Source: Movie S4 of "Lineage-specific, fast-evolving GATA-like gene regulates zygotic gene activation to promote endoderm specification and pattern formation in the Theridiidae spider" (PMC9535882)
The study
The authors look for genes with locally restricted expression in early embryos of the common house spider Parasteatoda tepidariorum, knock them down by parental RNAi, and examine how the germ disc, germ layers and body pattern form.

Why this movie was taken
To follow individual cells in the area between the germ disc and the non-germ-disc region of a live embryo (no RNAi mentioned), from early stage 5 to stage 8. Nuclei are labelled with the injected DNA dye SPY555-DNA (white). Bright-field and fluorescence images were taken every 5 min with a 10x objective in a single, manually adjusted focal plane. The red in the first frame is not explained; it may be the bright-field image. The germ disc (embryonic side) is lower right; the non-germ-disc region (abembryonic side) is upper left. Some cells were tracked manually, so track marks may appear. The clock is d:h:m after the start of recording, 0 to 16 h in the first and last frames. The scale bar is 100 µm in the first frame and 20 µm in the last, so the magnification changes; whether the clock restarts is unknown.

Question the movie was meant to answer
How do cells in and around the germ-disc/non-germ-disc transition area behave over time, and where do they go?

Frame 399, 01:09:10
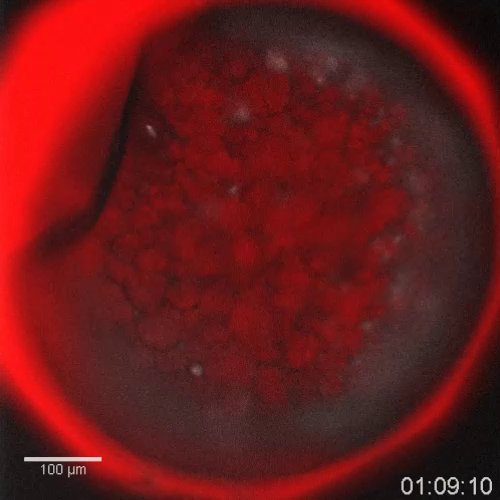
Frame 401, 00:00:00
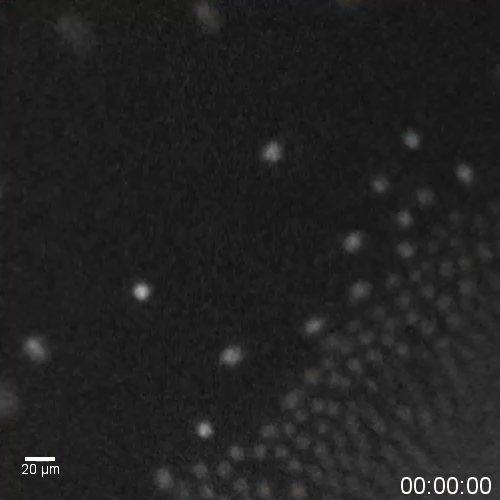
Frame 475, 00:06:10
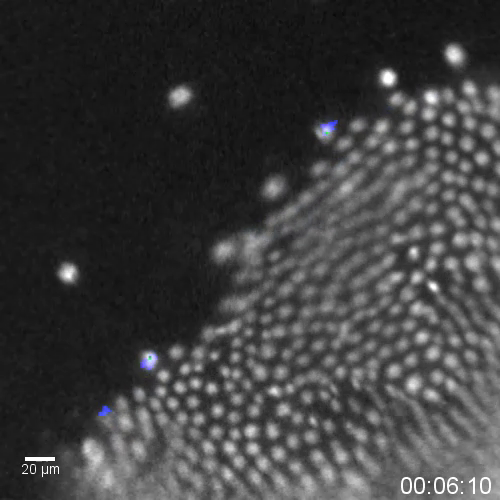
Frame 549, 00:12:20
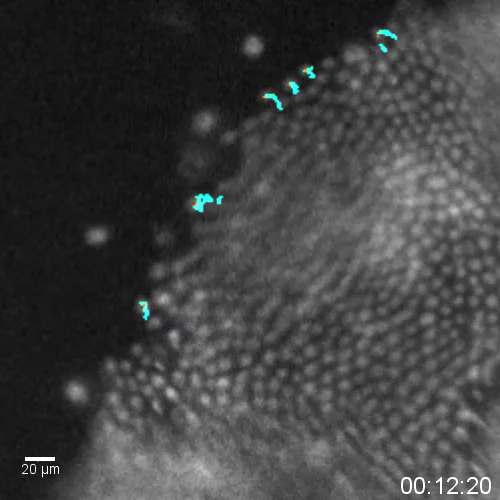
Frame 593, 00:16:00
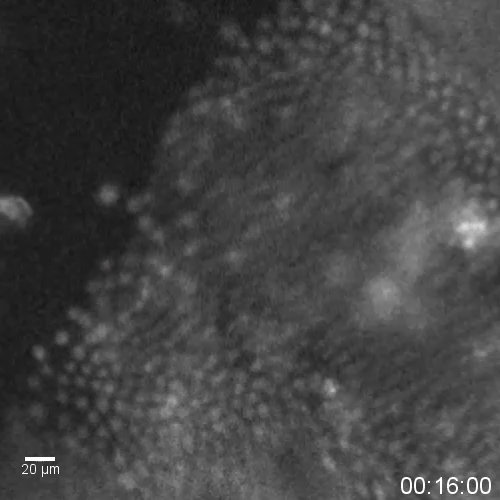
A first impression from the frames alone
Outside cells facing the mid-rim may sink before the disc reaches them. Seen: around 08:55 to 13:10 some nuclei ahead of the edge turn into faint enlarged haze, while other outside nuclei within a few tens of micrometres stay better defined. The whole-field image also darkens with time, but dye loss or a focal shift should affect neighbours similarly. Inference: some non-disc or former rim cells may enter the yolk on their own, outside the epithelium, and not only when overrun. They could become yolk-associated or endodermal cells. This bears directly on where transition-area cells go, which the notes left as 'may be sinking'.

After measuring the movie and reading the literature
Some nuclei ahead of the disc flicker
In one live spider embryo, 2 of 7 followed nuclei outside the advancing germ disc faded while neighbours stayed clear, brightened again for a while and then faded once more near the disc edge, but how deep they lay and where they ended up could not be tested.

The test that would settle this, depth over time, cannot be run: the movie has one manually adjusted focal plane. What follows is about brightness in one embryo.

The germ disc of the house spider advances over a sparse layer of large, yolk-filled cells. The first reader saw some nuclei of this layer turn hazy ahead of the disc while others stayed defined, and suggested they sink into the yolk on their own.

The selective fading is real in 2 of 7 outside nuclei. H2, just ahead of the mid-rim, matched its neighbours until frame 525, halved in one frame, and sat at 0.44 of their brightness over frames 540-559. H1 fell to 0.38 over frames 506-514. The controls A1 and A2 held a steady ratio to each other (5-95% 0.75-1.12). A1 later came up to the rim without such a fade, so this is not a rule for cells facing the rim. Two more nuclei, sampled every third frame, only dimmed slowly; another went from hazy to clear. A change of focus or dye should not single out H2 between two clear neighbours, and bright-field texture there did not soften, though that test is coarse.

The fading also reverses, at least for a time. In a blob list made without hand seeding, H1 went 147, 30, 105, 13, 79, and was bright again at frames 515-521; H2 rose from 44 to 75-81 for three frames. So a hazy nucleus ahead of the rim is not proof that a cell has left the surface.

Against a purely harmless bobbing, both nuclei dimmed again: H1 at frame 522, H2 at 564. H2's return lasted only about 15 min after nearly 3 h of dimness. A final entry, under the rim or into the yolk, therefore remains possible. That the nucleus which returns is the one that faded is also inferred. H2 mainly lost light rather than widened, which fits yolk passing over it, but the cause is untested.

The source paper reports from this movie that non-disc cells approach the rim and internalise below the disc; its sections and deeper focal planes show such cells under the rim. I found no mention of fading and return. A review leaves the fate of the non-disc cells open and suggests they may enter the yolk after being overgrown. What is new is small: two flickering nuclei.

My estimate: reversible dipping or shading about 50%, prelude to Phase 1 about 25%, committed independent sinking about 10%, internal cells or a track swap about 10%, imaging artefact about 5%.

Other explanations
1. Prelude to the published Phase 1 entry beneath the rim (about 25%). For: right cells and place; last seen fading beside the rim. Against: final entry not seen; timing against embryo stage not fixed here; A1 came up to the rim without such a fade.
2. Committed entry into the yolk ahead of the rim, the first reader's idea (about 10%). For: long H2 dim phase, both final fades come before visible covering. Against: the earlier fades reversed, so haze alone is not departure; A1, A2 do not do it. Needs a z-stack; cannot be run.
3. Haze is already internal cells showing at the rim, or nuclei swapped in the track (about 10%). For: H3 has no sharp origin; H1 moves about 27 px between 514 and 515; the paper shows internal cells just under the rim. Against: one outside blob at a time around each event.
4. Focus, bleaching or display (about 5% for the selective part). Against: A1 and A2 flank H2 and stay clear. Bright-field texture at H2 was 0.093-0.102 before frame 506 and 0.087-0.109 at 526-559; a 2-px test blur lowers the measure by about a quarter. Caveats: half resolution, compressed, track marks inflate 506-525, and the real later focus changes gave mixed results. The common slow dimming is probably dye or focus.

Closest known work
PMC9535882 (source, opened): same movie, same cells, entry below the rim reported. Left as new: only that 2 nuclei dimmed and re-brightened ahead of the rim.
PMC9574639 (opened, passages): review; fate of non-disc ('contra-orbital') cells unclear, perhaps overgrown by the dorsal field and then entering the yolk as vitellophages. Same question, no live record of this.
PMC4618530 (opened, passages): live tracking of internalisation at the disc rim in Latrodectus; rim cells, other species.
PMC4982120 (opened, passages): non-disc cells are large, thin at the margins, yolk-rich and variable in height.
PMC5574703, PMC11083766: seen in search only.

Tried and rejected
Dimming against lateral jumps: Spearman p 0.10-0.53, no support; no positive control, and the H1 track sat on a rim nucleus at 513-514. The H1 ratio for 506-514 includes those two wrong frames; the blob list shows H1 was dimmer still. H2 frame 555 (0.16) was a tracker miss: the blob list has the object at (173,206). Free-background fits were degenerate; first A1/A2 tracks had misses and were redone. First bright-field test had a position offset and was redone. No frozen frame. Correction to my earlier draft: 'both return' left out that both fade again.

